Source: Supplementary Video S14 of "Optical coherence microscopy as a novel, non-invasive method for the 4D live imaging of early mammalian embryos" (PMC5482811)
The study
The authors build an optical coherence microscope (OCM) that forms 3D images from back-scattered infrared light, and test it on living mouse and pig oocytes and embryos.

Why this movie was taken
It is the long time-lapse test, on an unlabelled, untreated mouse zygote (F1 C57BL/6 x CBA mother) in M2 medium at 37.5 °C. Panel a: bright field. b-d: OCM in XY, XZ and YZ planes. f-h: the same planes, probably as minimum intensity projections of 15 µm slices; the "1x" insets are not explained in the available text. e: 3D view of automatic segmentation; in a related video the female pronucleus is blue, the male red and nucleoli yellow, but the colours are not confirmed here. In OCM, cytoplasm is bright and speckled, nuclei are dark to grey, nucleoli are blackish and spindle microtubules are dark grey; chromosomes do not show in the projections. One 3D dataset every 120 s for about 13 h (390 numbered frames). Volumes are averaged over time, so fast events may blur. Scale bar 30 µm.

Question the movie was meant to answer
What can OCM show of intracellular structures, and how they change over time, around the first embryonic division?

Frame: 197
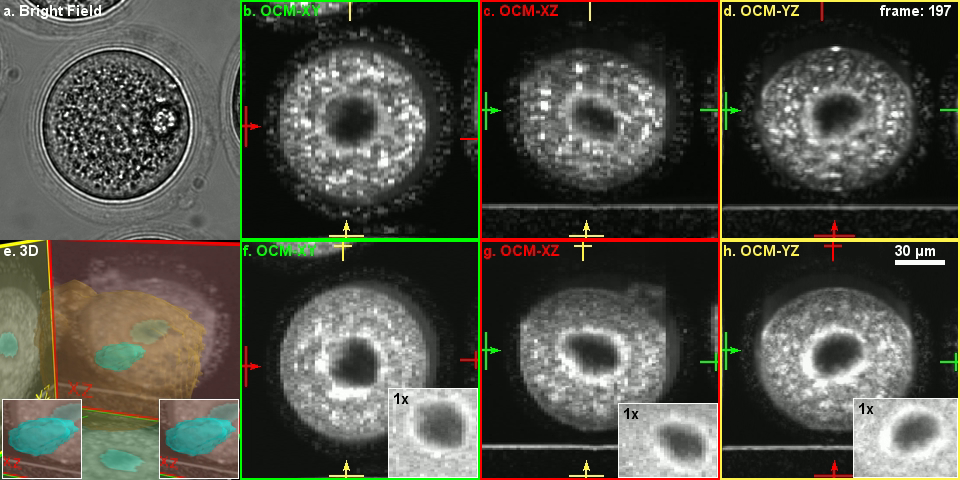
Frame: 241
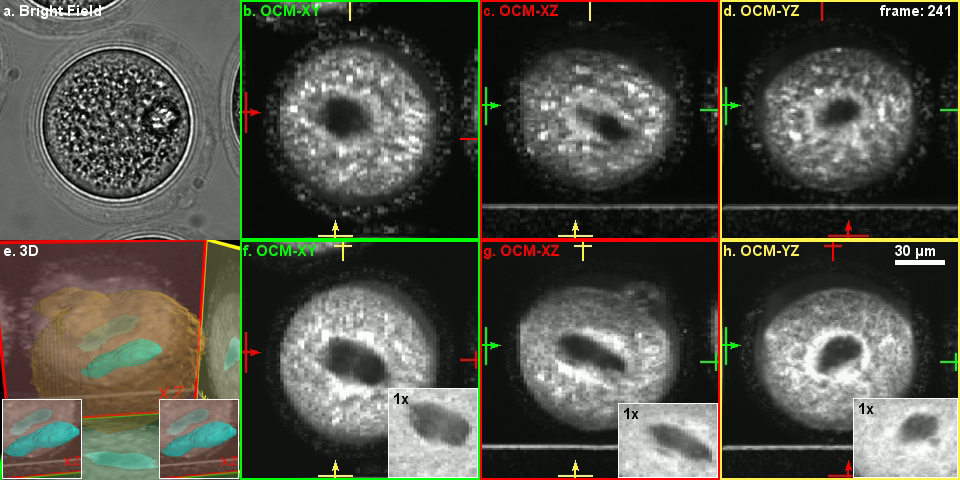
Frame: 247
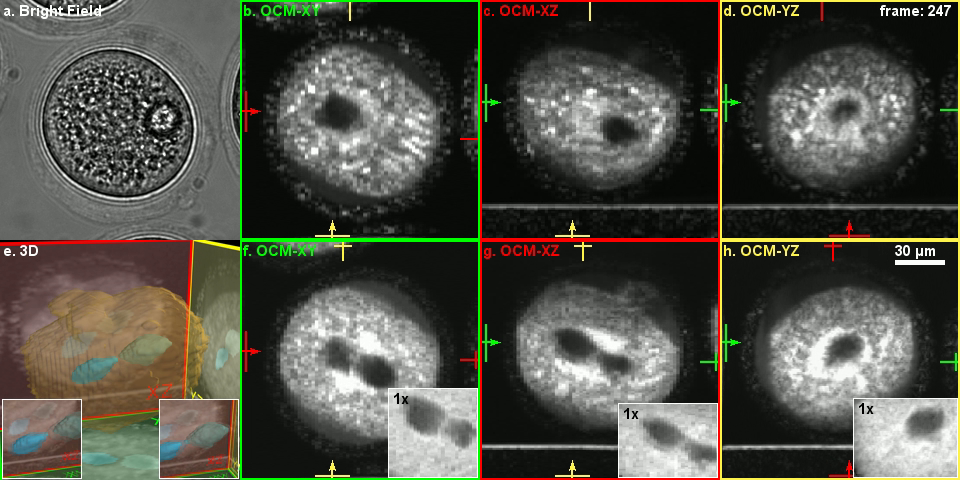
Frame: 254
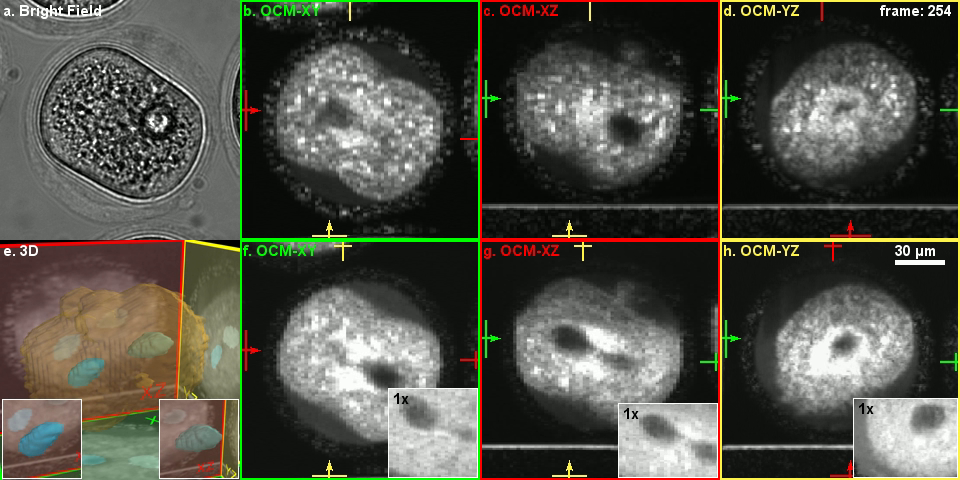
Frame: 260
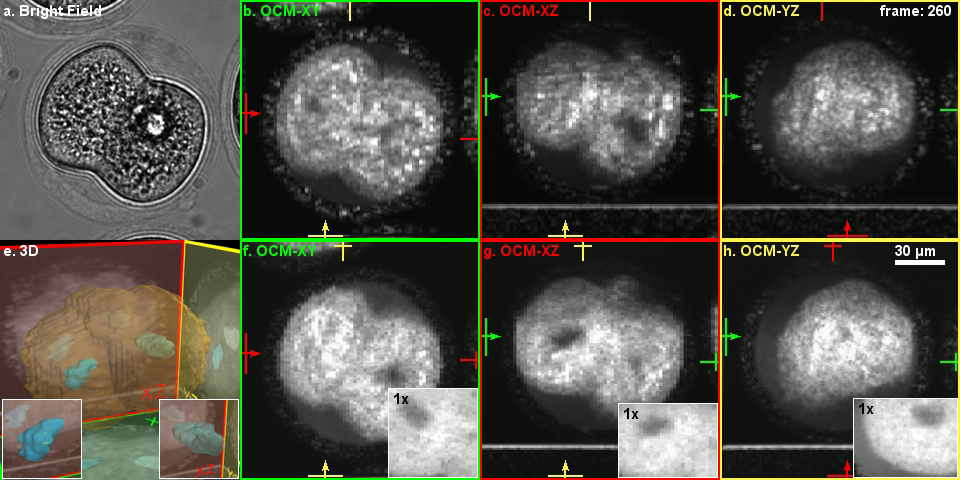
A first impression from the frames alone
The spindle region is flattened and, in YZ cross-section, bean-shaped rather than round. Seen: the weakly scattering region becomes slender in XZ but stays broad in XY (over 20 µm in the notes). In YZ close-ups from about 223 to 241 it looks curved, with a concave lower side. A single rotationally symmetric spindle would not be expected to look like this. Inference: the broad direction lies roughly along the old pronuclear axis, so two parental spindles lying side by side is one possible cause. Known: adjacent parental microtubule arrays have been reported in mouse zygotes. Other explanations are a flattened chromosome and membrane domain, the spindle tilt, unequal axial and lateral resolution, and the 15 µm projections.

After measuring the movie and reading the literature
First mitotic spindle zone is flattened, not bean-shaped
In one unlabelled mouse embryo the organelle-poor zone that holds the first mitotic spindle is about one and a half times broader than thick, but it is so from soon after the pronuclei break down, its "bean" curve is too small to trust, and the movie cannot show whether two parental spindles lie inside.

When the two pronuclei of a mouse zygote break down, they leave a space poor in scattering organelles, in which the first spindle forms. The first reader saw it thin in XZ, broad in XY and bean-shaped in YZ, and suggested two parental spindles. The decisive tests, tubulin and parental labels or tilted raw volumes, cannot be run here, so the cause is untested. What follows is one measured zygote.

The flattening is real. The reader used 15 µm minimum projections, which mislead for a tilted spindle: a round model gives 1.38-1.67 in panel h, like the 1.62 seen. The unprojected slices are better. Matching intensities show three fixed planes, d near-central. There the ratio is about 1.55, against 1.18-1.22 for the round model and 1.06-1.10 for a pronucleus. An ellipsoid fitted to all three planes gives a broad-to-thin ratio of 1.40-1.53 at 13 of 13 time points. The same method on a metaphase II spindle gives 1.17-1.27 in 8 of 9 runs. The result depends on threshold: tight contours reach 1.78, the loosest late ones fall to 1.15.

Two parts of the description fail. The flattening does not begin at 212-241; it is there by 178, and where it increases, at tight thresholds, it does so by 201. The bean is not established: defects in h at 220-242 are 0.6-1.7 µm, below the 1.9 µm resolution. A flat lower side with a small tail can be seen.

The reader's geometry holds here: the broad direction lies 6-21° from the projected pronuclear axis. But two touching pronuclei of the measured size and spacing, seen along the spindle axis, already predict a ratio of 1.60 and a thin direction 38° from z, near the observed values. So the old pronuclear footprint suffices without two spindles. A bright ridge visible at 160-166 is gone by 168, which does not exclude arrays in contact.

The Fig. 6 zygote speaks against both readings: its division axis lies near its pronuclear axis, yet its gap is also thin in z (by eye). Some z-linked flattening is therefore likely; the cell is slightly low in z.

Dual spindles in mouse zygotes are known, from Reichmann et al. as cited in PMC8563290 and PMC11199590. The source paper shows the shape but, in what I read, neither measures nor names it. This is a modest geometric feature, most likely inherited, with an open z contribution.

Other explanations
1. Side-by-side parental spindles, about 20%. Required test (tubulin and parental labels) cannot be run here. For: known in mouse zygotes; same predicted broad direction; the tight-threshold rise at 201. Against: a bright ridge is seen at 160-166 but no clear two-lobed profile along the YZ broad axis from 168 to 242, though touching arrays need not show one; Fig. 6 zygote is broad away from its pronuclear axis.
2. Flattening linked to z (mounting, cell shape or optics), about 20% as main cause. For: thin direction is near z in 2 of 2 zygotes; the cell is 1.13-1.15 times wider than high. Against: pronucleus AR in d only 1.06-1.10; thin axis about 30-38° off z at thresholds up to 0.5.
3. Tilt and 15 µm projection alone, about 5%. Explains h numerically, not d nor the three-plane fit.
Bean: threshold, speckle and bright clumps at the lower rim are the likeliest reading, since the defect is at or below resolution.

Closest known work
PMC8563290 (opened, passages), nearest: bovine dual spindles. It cites Reichmann et al. 2018 for two aligned arrays in mouse zygotes, and says adjacent dual and single spindles could not be told apart in most (54 of 72) bovine metaphases. Same: two genomes, two adjacent arrays. Differs: bovine, fixed or labelled, no organelle-free gap.
PMC11199590 (opened, passages): human first spindles; low aspect-ratio ones appeared dual. Same: width as a sign of duality. Differs: human, labelled, aspect ratio of the spindle rather than cross-section.
PMC4725770 (opened, passages): mouse zygote actin cage length and width; no two transverse axes in the passages seen.
Reichmann et al. 2018 was not found in the searches and not opened.
Left as new: only a label-free 3D ratio of the gap in one zygote.

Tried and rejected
The 15 µm YZ projection as evidence: a tilted round spindle gives the same AR. Border arrows as slice positions: intensity match shows fixed slices for b-d. S8 as a round control: the gap leaks into dark cortex, AR 1.28-1.83 with edge contact, and it is not used, although it does not support roundness. S7 control: 1.10-1.16 by volume at a local seed, 1.18 in a first pass, 1.17-1.27 by the same three-plane fit in 8 of 9 runs and 1.79 in one loose-threshold run; so a meiotic spindle's gap is not perfectly round either. Cell boxes in f and h include padding and were ignored. Searches 10, 11, 20, 21, 27, 28, 31, 32 showed no OCM report of zygotic spindle flattening.

